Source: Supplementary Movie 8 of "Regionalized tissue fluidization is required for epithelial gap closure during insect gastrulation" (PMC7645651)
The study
The authors film embryos of the red flour beetle, Tribolium castaneum, while the serosa, a non-dividing extraembryonic epithelium, spreads over the egg surface. The opening it leaves on the ventral side is called the serosa window. They use live imaging, cell shape analysis, laser cuts and gene knock-down to study the tissue's mechanics and how cells at its leading edge behave.

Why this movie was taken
To follow non-muscle myosin II at the rim of the serosa window at high magnification. The embryo is from a transgenic line expressing Tc-sqh-eGFP (myosin regulatory light chain fused to eGFP) ubiquitously, with no knock-down or laser cut described. It is filmed during Stage 4, in the serosa window closure phase. Single panel; each frame is a maximum intensity projection of a confocal stack. Colour shows myosin intensity: green is high, blue is low. The clock is mm:ss and runs from 00:00 to 75:44, about 71 s per frame over 65 frames. Scale bar 10 µm. Orientation is not stated for this movie.

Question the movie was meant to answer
How is myosin distributed around the rim of the serosa window, and what do the cells along the rim do over time?

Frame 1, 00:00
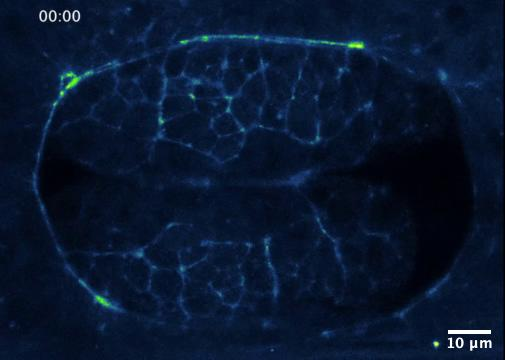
The serosa is closing over the ventral face of the Tribolium embryo, and the opening it has left, the serosa window, is still about 100 by 65 µm. Serosa cells do not divide, so the sheet must cover the egg by spreading and changing shape, while its rim shrinks toward closure. In other closing epithelia, such as those in dorsal closure and wound healing, myosin II pulls on actin in a cable shared by the edge cells, and the cable tightens like a purse string. A shrinking rim also has room for fewer cells, so cells must either narrow their edges or leave it. The movie can test how myosin is distributed and what rim cells do.

Sqh-eGFP marks where myosin II accumulates, though not tension directly. A nearly continuous myosin line already follows the smooth, rounded rim, as expected if edge cells share a contractile cable. It is uneven: strong along one long side and in short segments at two corners, but faint elsewhere. The brightest segments may be cells shortening their rim edges; one frame cannot show that. Inside the window, weaker junctional myosin outlines smaller cells, probably embryonic, flanking a midline groove. The dark areas are probably tissue curving below the imaged depth.

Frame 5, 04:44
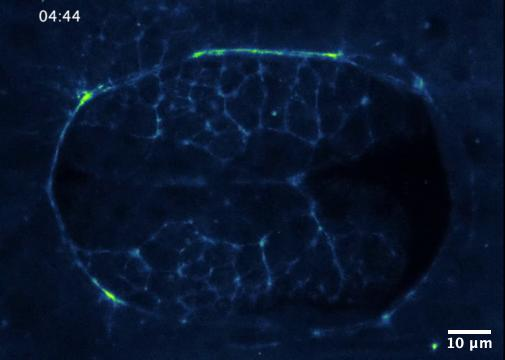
The serosa is advancing over a nearly stationary embryo, and its rim tightens as it goes. The window shortens from about 102 to 93 µm, mostly by both ends moving in at roughly 1 µm/min, and narrows by a few micrometres. The embryonic junctions near the midline barely shift, so the rim is moving relative to the embryo, not simply drifting with it.

The rim contracts unevenly. The myosin-rich stretch along one long side shortens from about 42 to 34 µm, proportionally more than the window as a whole, and straightens while staying bright. This supports the earlier idea that strong myosin marks actively shortening edges, and straightness suggests tension, though only a cut would test that. At one corner, a small myosin loop just outside the rim condenses into a compact spot, probably a cell narrowing its rim edge, perhaps before leaving; its exit is not yet visible. The dim stretches move inward too, so they may be pulled by neighbours or carried by the spreading sheet.

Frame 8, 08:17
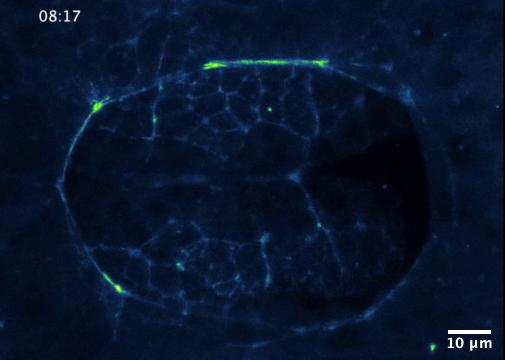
The rim keeps contracting at its myosin-rich segments. The long one shortens steadily from about 34 to 29 µm (roughly 16%), while the whole window shortens only about 7%, to 86 µm. Its myosin becomes stronger and more continuous, as expected if the motors are concentrated on a shrinking edge, though new recruitment may add to it. The short segment at the opposite corner also shrinks, so local edge shortening is not unique to one cell or group of cells.

Myosin is also redistributing: it strengthens along the formerly dim arc next to the compact corner spot, and this arc now meets its neighbour at an angle where a serosal junction probably attaches. Such kinks suggest linked segments pulling with different strength rather than a uniform ring. The faint end of the window nevertheless advances about twice as fast as the other (roughly 1.3 versus 0.6 µm/min), so local myosin does not predict local advance; spreading behind the rim or weaker resistance may explain this. The spot at the corner persists, with no clear cell exit yet.

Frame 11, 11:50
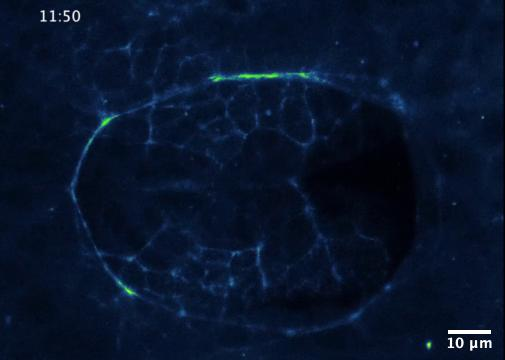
The rim is losing length mainly where myosin is concentrated. The long myosin-rich segment shortens steadily from about 29 to 24 µm, and the newly enriched arc beside the corner spot shrinks from about 20 to 18 µm. The dimmer stretches between these segments keep nearly the same length, while the window as a whole shortens only about 7%, to 80 µm. This fits edge cells contracting individually within a linked rim, with weaker edges holding their length and transmitting the pull, rather than one uniformly tightening ring. Laser cuts would be needed to confirm tension.

At the corner, the compact spot draws out along the rim as myosin extends into the adjacent arc, so its edge cell has not visibly left. The short segment at the opposite corner barely shortens, so bright myosin does not guarantee rapid shrinkage.

Both ends advance at about 0.8 µm/min in the frame, so the faint end has lost its lead. The embryo also shifts about 1 µm away from the faint end; relative to the embryo, that end is if anything the slower one (about 0.7 versus 1.0 µm/min).

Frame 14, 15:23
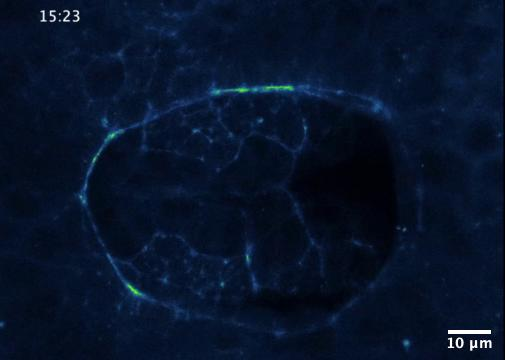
The rim keeps losing length in its myosin-rich edges while its dim stretches beside the long segment hold. That segment contracts in each successive frame, from about 24 to 19 µm, and the arc beside the corner spot shortens from roughly 18 to 16.5 µm. The two dim stretches flanking the long segment stay near 24 and 20 µm, supporting edge-by-edge contraction.

The long segment's myosin breaks into two blocks as it shortens, perhaps marking two neighbouring cell edges or uneven motor clusters. The corner spot fades and spreads along its arc, while the kink at the arc's far end brightens. Bright myosin is therefore not fixed to one site; no cell has clearly left.

The window shortens about 9%, to 73 µm. The faint end moves faster in the frame (about 1.3 versus 0.7 µm/min), but embryonic junctions at the midline and beside it shift together by about 2 µm away from that end. Relative to the embryo the order reverses, with the faint end at roughly 0.7 µm/min and the myosin-rich end at 1.3. The embryo or whole egg is therefore moving, and the faint end's apparent lead here is not a faster advance over the embryo.

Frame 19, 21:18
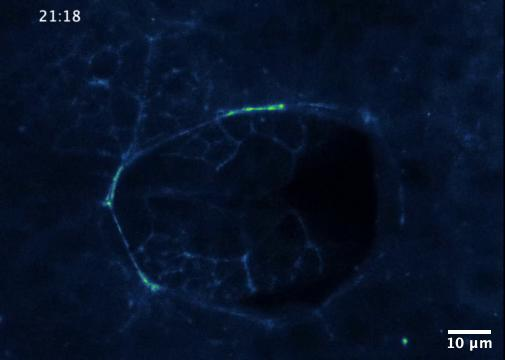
The rim cells are now contracting fastest at the arc beside the old corner spot, which shortens steadily from about 17 to 10 µm. This is roughly 40%, against about 25% for the long myosin-rich segment (about 19 to 14 µm). The dim stretch between them holds its length or lengthens slightly (24 to 26 µm), so it is probably being pulled taut by its contracting neighbours. The arc dims somewhat as it shrinks, so contraction rate does not simply follow myosin level.

The rim is also turning from a smooth curve into straight edges meeting at corners, as expected if linked edges pull unequally. A myosin line appears to run outward from one end of the arc, but the serosa has largely slid over it: at 15:23–17:45 the same embryonic junction continues on both sides of the rim. It is therefore weak evidence for neighbouring serosa pulling on that corner, although a serosal junction may overlie it. A short stub that travels with the kink at the arc's other end is a better candidate for an attached serosal junction.

The long segment's two blocks draw together into a nearly continuous line, which fits shifting motor clusters but does not exclude two cell edges. The window shortens about 15%, to 62 µm, while embryonic junctions shift only about 1 µm, so both ends truly advance. No cell has clearly left the rim.

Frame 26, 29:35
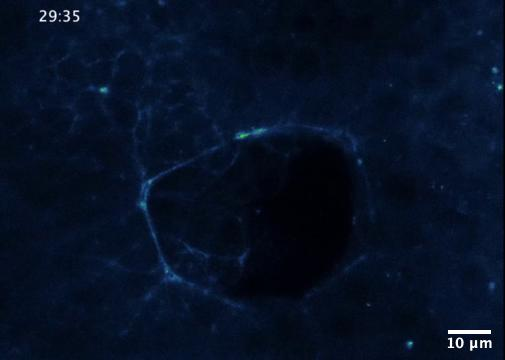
The serosal rim is tightening further, and edge cells with dimmer myosin now shorten too. The long myosin-rich segment falls from about 14 to 7.5 µm. The arc at the old corner spot halves, from about 10 to 5.5 µm, mostly in the first 5–6 minutes, then nearly stalls. The next edge toward the opposite corner shrinks from about 21 to 17 µm, and the dim stretch between arc and long segment from about 26 to 23 µm. That stretch no longer simply transmits pull, though strongly enriched segments still lose proportionally more.

Outside the arc, the single myosin line separates into two from about 25 minutes. A curved one stays with the small embryonic cells seen through the serosa; a straight one moves inward with the rim, so it is a serosal junction. The arc's own myosin also runs as two strands about 1 µm apart that meet at its ends, perhaps the front and back of a cell tapering to a narrow rim edge. That would be a plausible step before leaving, but no exit is clear. The beaded line near the other end of this straightened region does not follow the rim and is probably embryonic too. Myosin brightens briefly at the opposite corner, then fades as the arc also dims.

The window shortens about 20%, to 50 µm, over an embryo that moves little. Other embryonic outlines fade, partly as the serosa covers them and probably as that tissue passes below the imaged depth.

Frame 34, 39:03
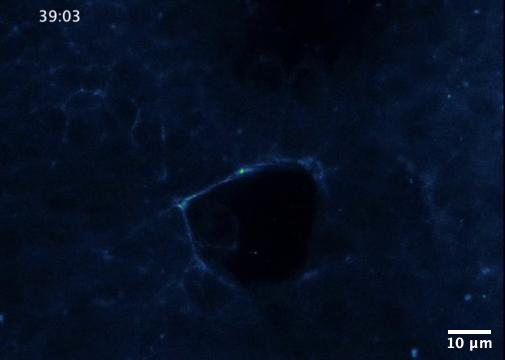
At least two edge cells have now shrunk their rim edges almost to points, the clearest evidence yet of cells leaving the rim. The arc at the old corner spot, nearly stalled earlier, resumes: it falls from about 5.5 to 2 µm by 35:30, collapsing through a small myosin-rich triangle, then becomes a single vertex by 37:52. A serosal junction runs outward from that vertex. The long myosin-rich segment similarly condenses from about 7 µm to one spot. This fits cells handing their place at the rim to their neighbours, a rearrangement that shortens the rim without cell division; whether the cells fully detach cannot be resolved.

The edge between these two points, though less myosin-rich, also shortens, from about 23 to 16 µm, so remaining cells narrow their edges too. Myosin becomes a diffuse, frayed patch at the opposite corner. The window shortens from about 50 to 32 µm, at nearly 2 µm/min along its long axis. Averaged around the whole rim, however, the inward speed stays near 0.7–0.8 µm/min, much as before. The collapse of rim edges therefore goes with a rounder opening more than with a clear overall acceleration.

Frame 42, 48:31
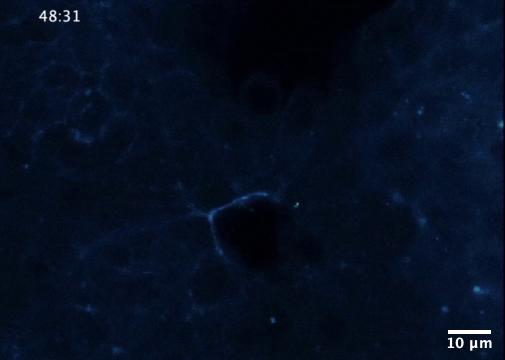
The serosa closes most of the remaining window: it halves from about 32 to 16 µm long and from 28 to 17 µm wide. Most of the length is lost early (about 2.6 µm/min until 42:36, then nearer 1.2), so the fast shortening of the long axis was temporary.

The edge between the two shrunken points shortens from about 16 to 8.5 µm by 44:58, then largely holds. Its neighbour past the old corner spot shortens from about 15 to 9 µm. At that corner, two serosal junctions meet just outside the rim, joined to it by a short stem. This suggests that a cell has detached and its neighbours now touch in front of it, strengthening the case for rim exit.

Myosin at the second point disperses into weaker puncta along the rim, perhaps as the motors are released or shared with adjoining edges once that edge has collapsed. The rim opposite is almost free of visible myosin yet advances about 8 µm, while the embryo shifts only about 1 µm. Visible myosin still does not predict local advance; pulling by linked edges or serosal spreading could move it.

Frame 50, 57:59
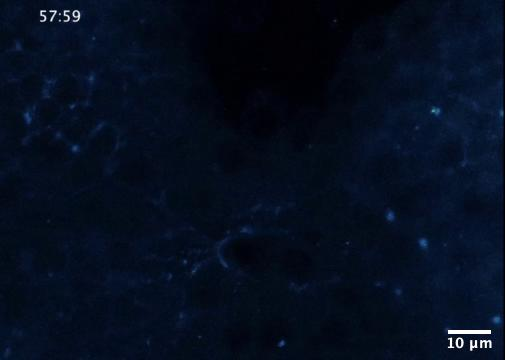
The serosa has nearly sealed the window: the opening shrinks from about 17 to 7–8 µm across, at a fairly steady 1 µm/min, into a small, blurred slit. Puncta on both sides of it shift 5–7 µm in the same direction, probably drift or whole-tissue movement, so shrinkage is more reliable here than the advance of any one edge.

The last myosin-marked edges still shorten: the one past the old corner spot falls from about 9 to 5 µm, while the edge leading to the second point shortens only modestly. Their sharp corner rounds into a smooth arc, suggesting that the serosal junction there no longer pulls outward as strongly relative to rim tension.

Rim myosin weakens as the window closes, perhaps through disassembly, though blur may contribute. Faint myosin puncta now fan out behind the arc and form a broken line just outside the rim, probably serosal junctions, some perhaps of cells that have left the edge. Complete sealing is not yet visible.

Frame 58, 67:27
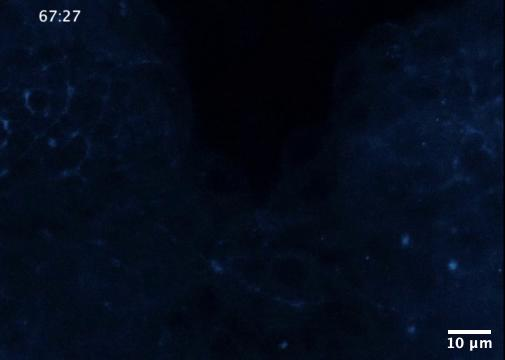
The serosa seals its window to within what this movie can resolve, and the myosin-rich rim dissolves as a recognisable structure. The arc at the old corner spot still borders the slit at 59:10, then weakens and breaks up, leaving a compact spot. The dark opening fades to the level of the surrounding serosa at about 60–63 minutes. The round dark outline that remains beside it is not a leftover hole: it was already next to the slit while the window was open, and matches the dark nuclei of other serosal cells.

By 67:27 a broken myosin line about 20 µm long runs from the spot to a faint patch that already lay below this nucleus before sealing. It is therefore probably a junction between serosal cells that now meet at the closure site. A purse string has no free edge left to shorten once opposing cells meet, so its disassembly is plausible. Fusion itself, at the level of membranes or layers, is not reported by the marker.

Tissue on either side is meanwhile moving apart: small, probably embryonic cells on one side shift about 6 µm outward, while puncta across from them move 7–8 µm, partly the opposite way. A dark wedge between them extends toward the closure site. It lies across the direction of the early midline groove, so it need not be that groove. Uniform drift cannot explain the divergence; embryonic reshaping, or a change in which depth is imaged, could.

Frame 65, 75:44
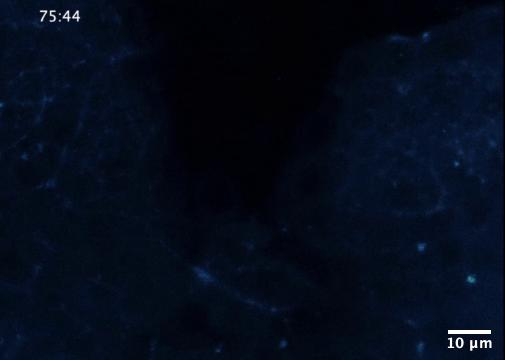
The serosa keeps a myosin-marked junction at the closure site but no longer contracts it. The line running from the old corner spot becomes more continuous, and the spot draws out along it, mostly after 71:00, while its length stays near 20 µm. The earlier rim segments shortened steadily, so this is not an active purse string. Around 69:49 a second, fainter line leaves the same spot, and the two enclose one nucleus. They are thus probably the borders of a serosal cell whose tip reaches the closure site. In another embryo of this study, filmed for F-actin, junctions likewise run from the closure point between serosal cells after the opening disappears. Some myosin persists or gathers here after the rim has broken up, as expected for junctions that remain once the edge is gone. No opening remains visible.

The tissue keeps moving apart. The line shifts about 5 µm toward one side, while two bright puncta across from it move 4–6 µm the other way, and the dark wedge between the two sides widens. The small embryonic outlines shift about 5 µm, distort and fade. Embryonic reshaping beneath the serosa probably contributes, though changing imaged depth could also.

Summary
The serosa, which cannot add cells by division, closes its window by spreading while its edge cells shorten a linked rim. At 00:00 the opening is about 100 by 65 µm, with myosin II concentrated in a few rim segments. Until about 20 minutes the enriched edges shorten most while some dim neighbours hold their length, so the rim contracts edge by edge rather than as a uniform ring. From about 21:18 the rim becomes straighter and more angular, as expected if linked edges pull unequally. By 39:03 two edges have shrunk almost to points, probably as cells give up their place at the rim. The long axis shortens fastest around then, at 2–2.6 µm/min, but the rim's mean inward speed stays near 0.6–0.8 µm/min from the start to 48:31. The window is about 16 µm long at 48:31 and a 7–8 µm slit at 57:59. It can no longer be told from the surrounding serosa by about 63 minutes. A weak myosin line, probably a serosal junction, persists to 75:44. Fusion itself is not reported.

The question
Myosin is unevenly distributed around the rim: strong in a few edges, weaker between them, and sparse at one end of the window (00:00, 11:50). This pattern changes, as enriched segments brighten, fade and split. Rim cells shorten their edges at different rates. The long enriched segment falls from about 42 to 7.5 µm by 29:35, then condenses to a spot by 39:03, while the arc at one corner becomes a vertex by 37:52. Junctions meeting outside that vertex at 48:31 suggest cell exit. The movie answers the distribution and edge-shortening parts clearly, but cell exit only partly. Most serosal outlines are too faint to follow whole cells, and embryonic junctions show through the serosa beside the rim. Tension was not measured.

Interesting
First, the rim with least visible myosin advances steadily without its own bright segments. In the frame it covers about 23 µm in the first 21 minutes against 17 µm for the enriched end. The embryo drifts about 5 µm in the same time, however, so relative to it the figures are nearer 17 and 22 µm. I am fairly sure the dim end advances, and unsure why. Pulling through linked edges or spreading could drive it. So could folding: in Tribolium an amniotic fold advances anteriorly over the embryo before the cable closes the window (PMC11274815), but this movie's orientation is not stated. Cuts at dim and bright edges, compared with cuts in the serosa behind them, would test this.

Second, rim myosin is dimmer at 29:35–48:31 than at 00:00, yet the rim moves inward at about the same mean speed. A shorter rim with fewer cells may need less motor. Bleaching may contribute, but parts of the field beyond the rim do not dim over this time, so it is unlikely to be the whole cause. I am moderately sure of the dimming. A membrane or actin marker imaged alongside, with sparser sampling, would separate these.

Third, as the window seals, tissue on either side of a dark wedge moves apart by several micrometres (57:59–75:44). The wedge lies across the direction of the early midline groove. Embryonic reshaping beneath the serosa could cause this, but changing imaged depth could mimic it, so confidence in the cause is low. Deeper stacks with separate serosal and embryonic labels would tell.

